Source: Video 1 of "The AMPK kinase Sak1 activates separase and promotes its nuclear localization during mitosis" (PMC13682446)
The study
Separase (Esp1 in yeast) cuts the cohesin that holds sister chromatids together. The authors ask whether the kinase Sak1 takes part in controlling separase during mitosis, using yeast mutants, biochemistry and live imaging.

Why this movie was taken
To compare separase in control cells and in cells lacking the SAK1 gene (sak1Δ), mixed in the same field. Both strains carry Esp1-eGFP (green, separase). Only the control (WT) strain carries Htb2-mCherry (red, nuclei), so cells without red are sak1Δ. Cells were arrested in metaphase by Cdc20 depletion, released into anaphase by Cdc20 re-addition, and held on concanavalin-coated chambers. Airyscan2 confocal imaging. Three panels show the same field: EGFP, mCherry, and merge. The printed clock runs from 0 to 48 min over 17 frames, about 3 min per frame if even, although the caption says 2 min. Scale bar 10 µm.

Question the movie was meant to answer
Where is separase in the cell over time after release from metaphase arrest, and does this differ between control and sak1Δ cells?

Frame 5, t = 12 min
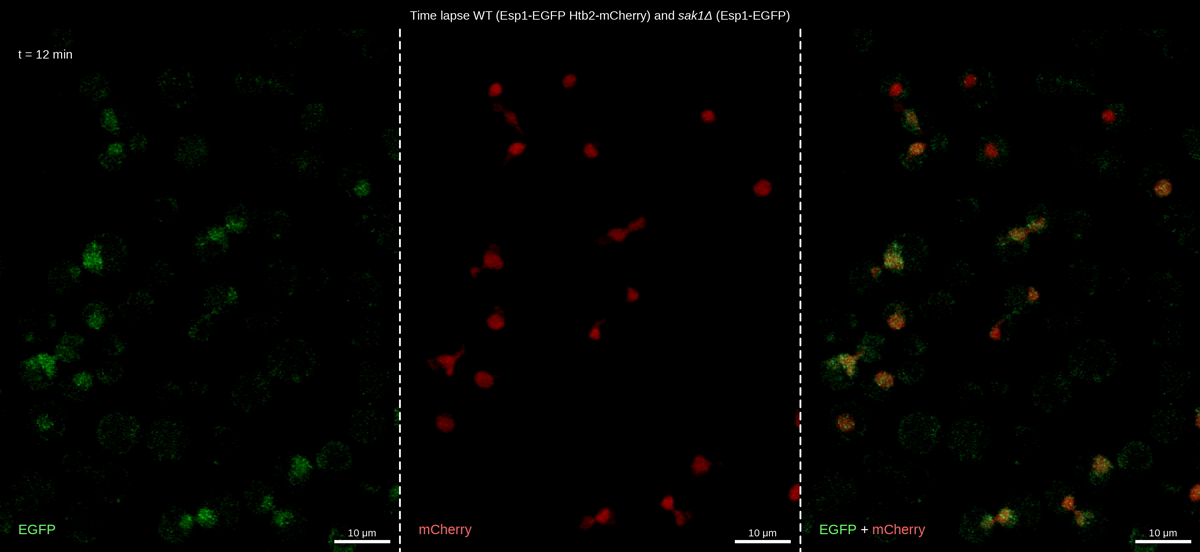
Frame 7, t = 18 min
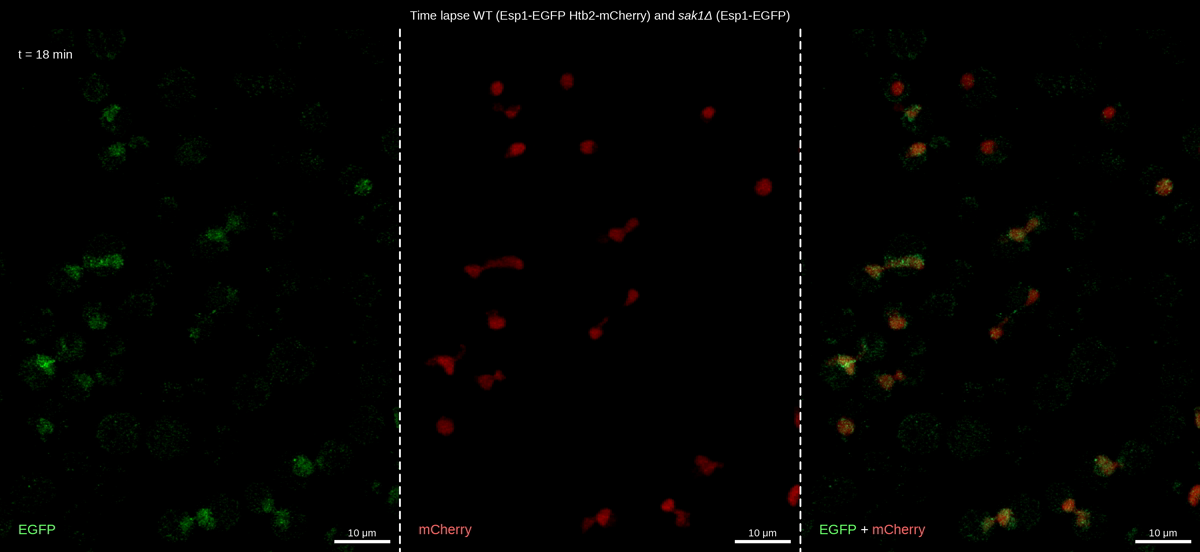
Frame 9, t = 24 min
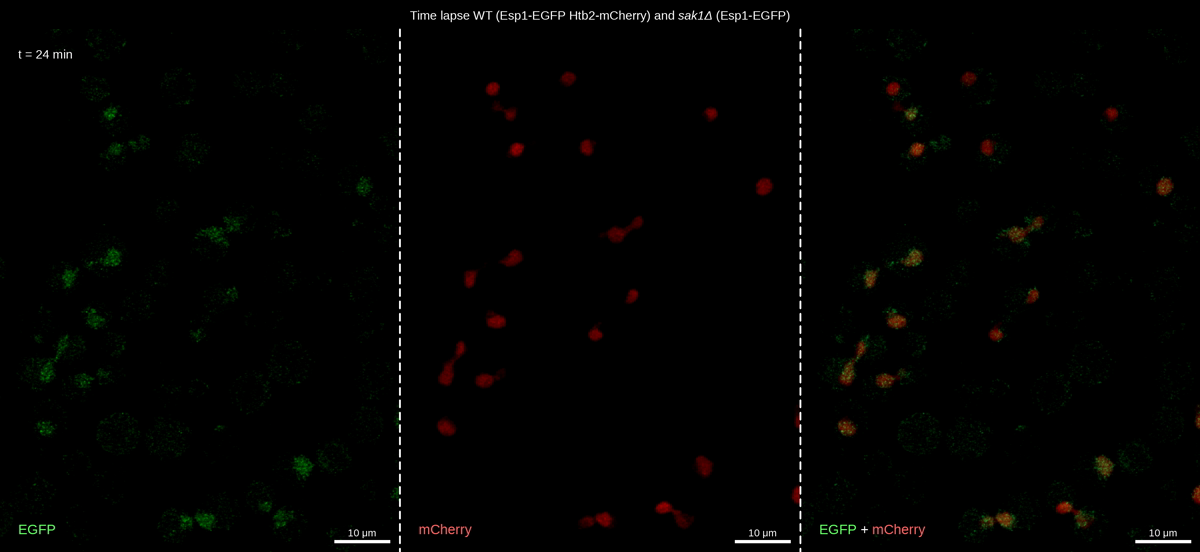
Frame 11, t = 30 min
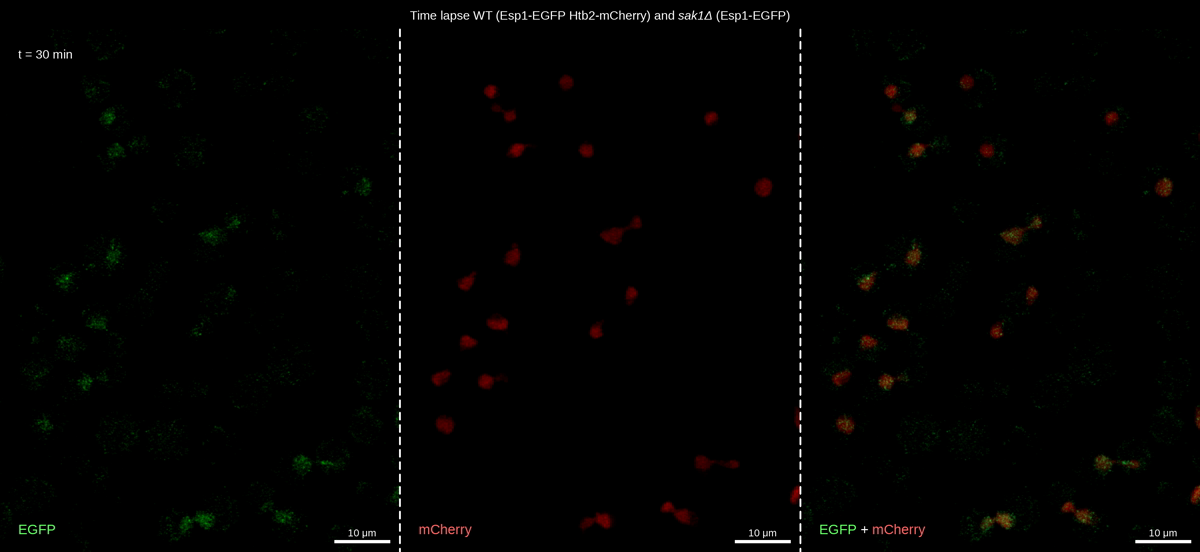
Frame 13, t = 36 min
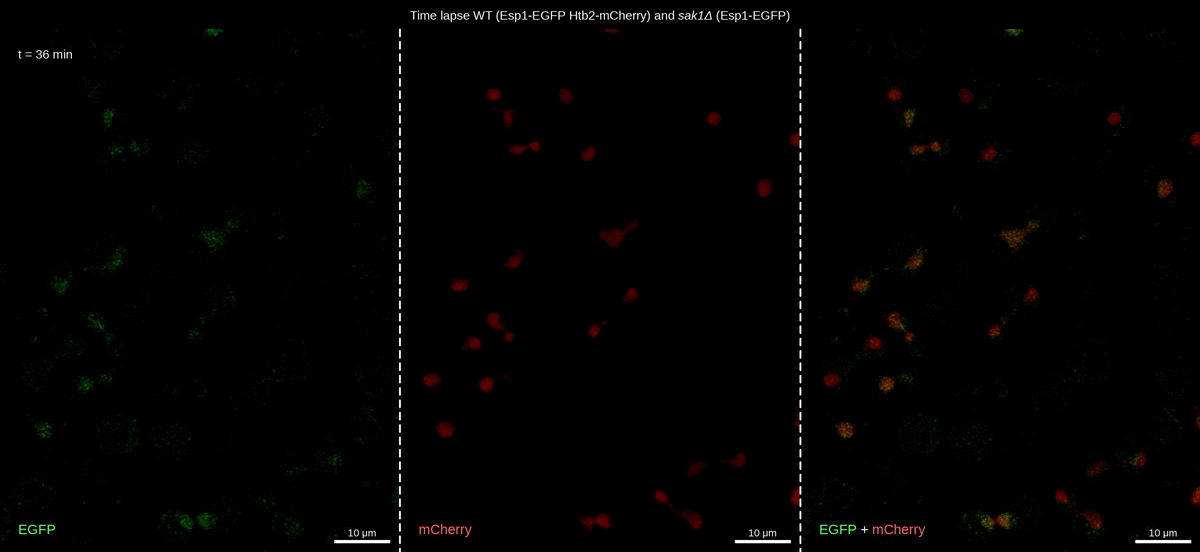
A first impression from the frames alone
A short bright Esp1 streak appears before complete separation and nuclear Esp1 loss. Seen: in three control cells Esp1 condenses into a short streak within or between joined lobes. Each cell later loses its chromatin link (by 27–30, 33 and 45 min) and most of its Esp1. The central two-lobed nucleus, which never separates, shows no comparable lasting streak. Known: separase binds the spindle. Inference: Esp1 may concentrate on the spindle at or just before anaphase onset, making the streak an early marker of commitment that separates real anaphase from chromatin transit. Three cells is a small sample.

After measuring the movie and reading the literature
Separase lines up in some dividing nuclei
In two of six separating control yeast nuclei the chromosome-releasing enzyme separase clearly forms a brief bright line as the nucleus stretches; this is probably its already known place on the spindle, and it does not come measurably before the stretching.

Budding yeast separase must reach chromosomes and is also thought to work on the spindle. The first reader saw it gather into a short streak in three control cells and suggested a mark of commitment before the nucleus separates. Two things must be said first. The spindle link cannot be tested here, because no spindle marker was imaged. The claimed lead was tested at 3 min sampling and was not found.

The streak is clear in two of the three cells. In the pronged nucleus a line crosses the bud neck at 21-24 min; in the lower-right cell a line spans the neck at 30 min, bright where histone is dim. Both exceed all 85 nucleus-frames from five nuclei that do not separate. The third lies within that range and scored higher at 0 min. Counting three separating nuclei that the first reader missed, two of six are clear. The central nucleus has none. Esp1 loss in the three cells is beyond bleaching: they end at 0.06-0.07 of their start, non-separating nuclei at 0.22-0.40, and another separating nucleus (D) at 0.15. So streak and loss are not tightly tied. In all three named cells chromatin already reached the bud in the streak frame.

Movie 4 was an independent test. In eight control nuclei aligned to first elongation, six scored higher afterwards, p=0.039, and four exceeded the 95% level of non-dividing windows. Against this, three of 21 non-dividing nuclei reached similar scores at some time, stretched nuclei offer the filter more area, and three early events were left out; with them, eight of 11 rise. One frame before elongation only one of eight was raised. One control cell in movie 6 shows a line by eye. The streak thus accompanies elongation in some cells.

The best explanation is Esp1 on the elongating spindle, about 65%. Free nuclear Esp1 squeezed into a narrow nucleus remains open; a tubulin marker and a free nuclear GFP would decide. Nothing here speaks about sak1-delta cells, which were not scored.

The source paper reports nuclear accumulation and late-anaphase loss, with no streak in the passages read. Its figure images could not be viewed. The nearest paper opened, PMC5880407, states that Esp1 moves with Slk19 to the central spindle at anaphase onset, citing work from 1999-2001 that could not be opened. This is a known placement seen again. Almost nothing is left as new beyond one cell in which the line may outlast chromatin separation.

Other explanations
1. Free nuclear Esp1 squeezed into a thin stretched nucleus (about 20%; shape, not binding). For: the line follows stretching. Histone does not mark the nucleoplasm, so bright EGFP beside dim histone does not exclude it. Against: B is brighter in the neck than in the main lobe (inference from the profile and picture). 
2. Noise, bleaching and display scaling (about 10% overall, higher for C). For: C scores higher at 0 min; 5.4% of 257 non-dividing windows and 3 of 21 non-dividing nuclei in movie 4 reach 10.5; stretched nuclei offer more pixels to the filter. Against: A and B exceed all 85 null frames. 
3. Motion between colour tracks could shift the line against chromatin, but would not create it. 
4. Early commitment signal (about 5%). Against: 1 of 8 nuclei raised one frame earlier, separations without a clear streak, and an interval too long to order events.

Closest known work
Nearest opened: PMC5880407, which states that Esp1 and Slk19 localise to the kinetochore and move together to the central spindle at anaphase onset, and that securin promotes loading of separase on the spindle. Same: place and time. Differs: it cites earlier work in the passages read and does not show this strain. Left as new: at most a live view in these cells, with a possible line persisting in one cell (D). PMC2193664 (its reference for spindle association of Esp1 regulated by Pds1) and PMC2610359 (separase and Slk19): attempted, not available. PMC13682446 (source, opened): nuclear accumulation and loss only. PMC10760073 (search abstract only): separase relocalises from kinetochore structures at anaphase onset in meiosis I.

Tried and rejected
A score divided by nuclear mean was rejected because bleaching inflates it in dim frames. Automatic events in the main movie gave two, one of them an edge cell, so cells were measured in hand-placed windows, which can include a neighbour. Three early movie 4 events were left out (t0 below frame index 10), a cut made after seeing them. Adding them from the printed scores of a check gives 8 of 11 rising (7.2 against 4.5; 5.8 against 5.7; 6.8 against 8.1), and still only 4 with a high peak. Of the five non-separating nuclei, the top one looks stretched in the last frame and may be entering anaphase. sak1-delta cells were not scored: no nuclear marker and weak EGFP. Not run: correction for the larger area of stretched nuclei.

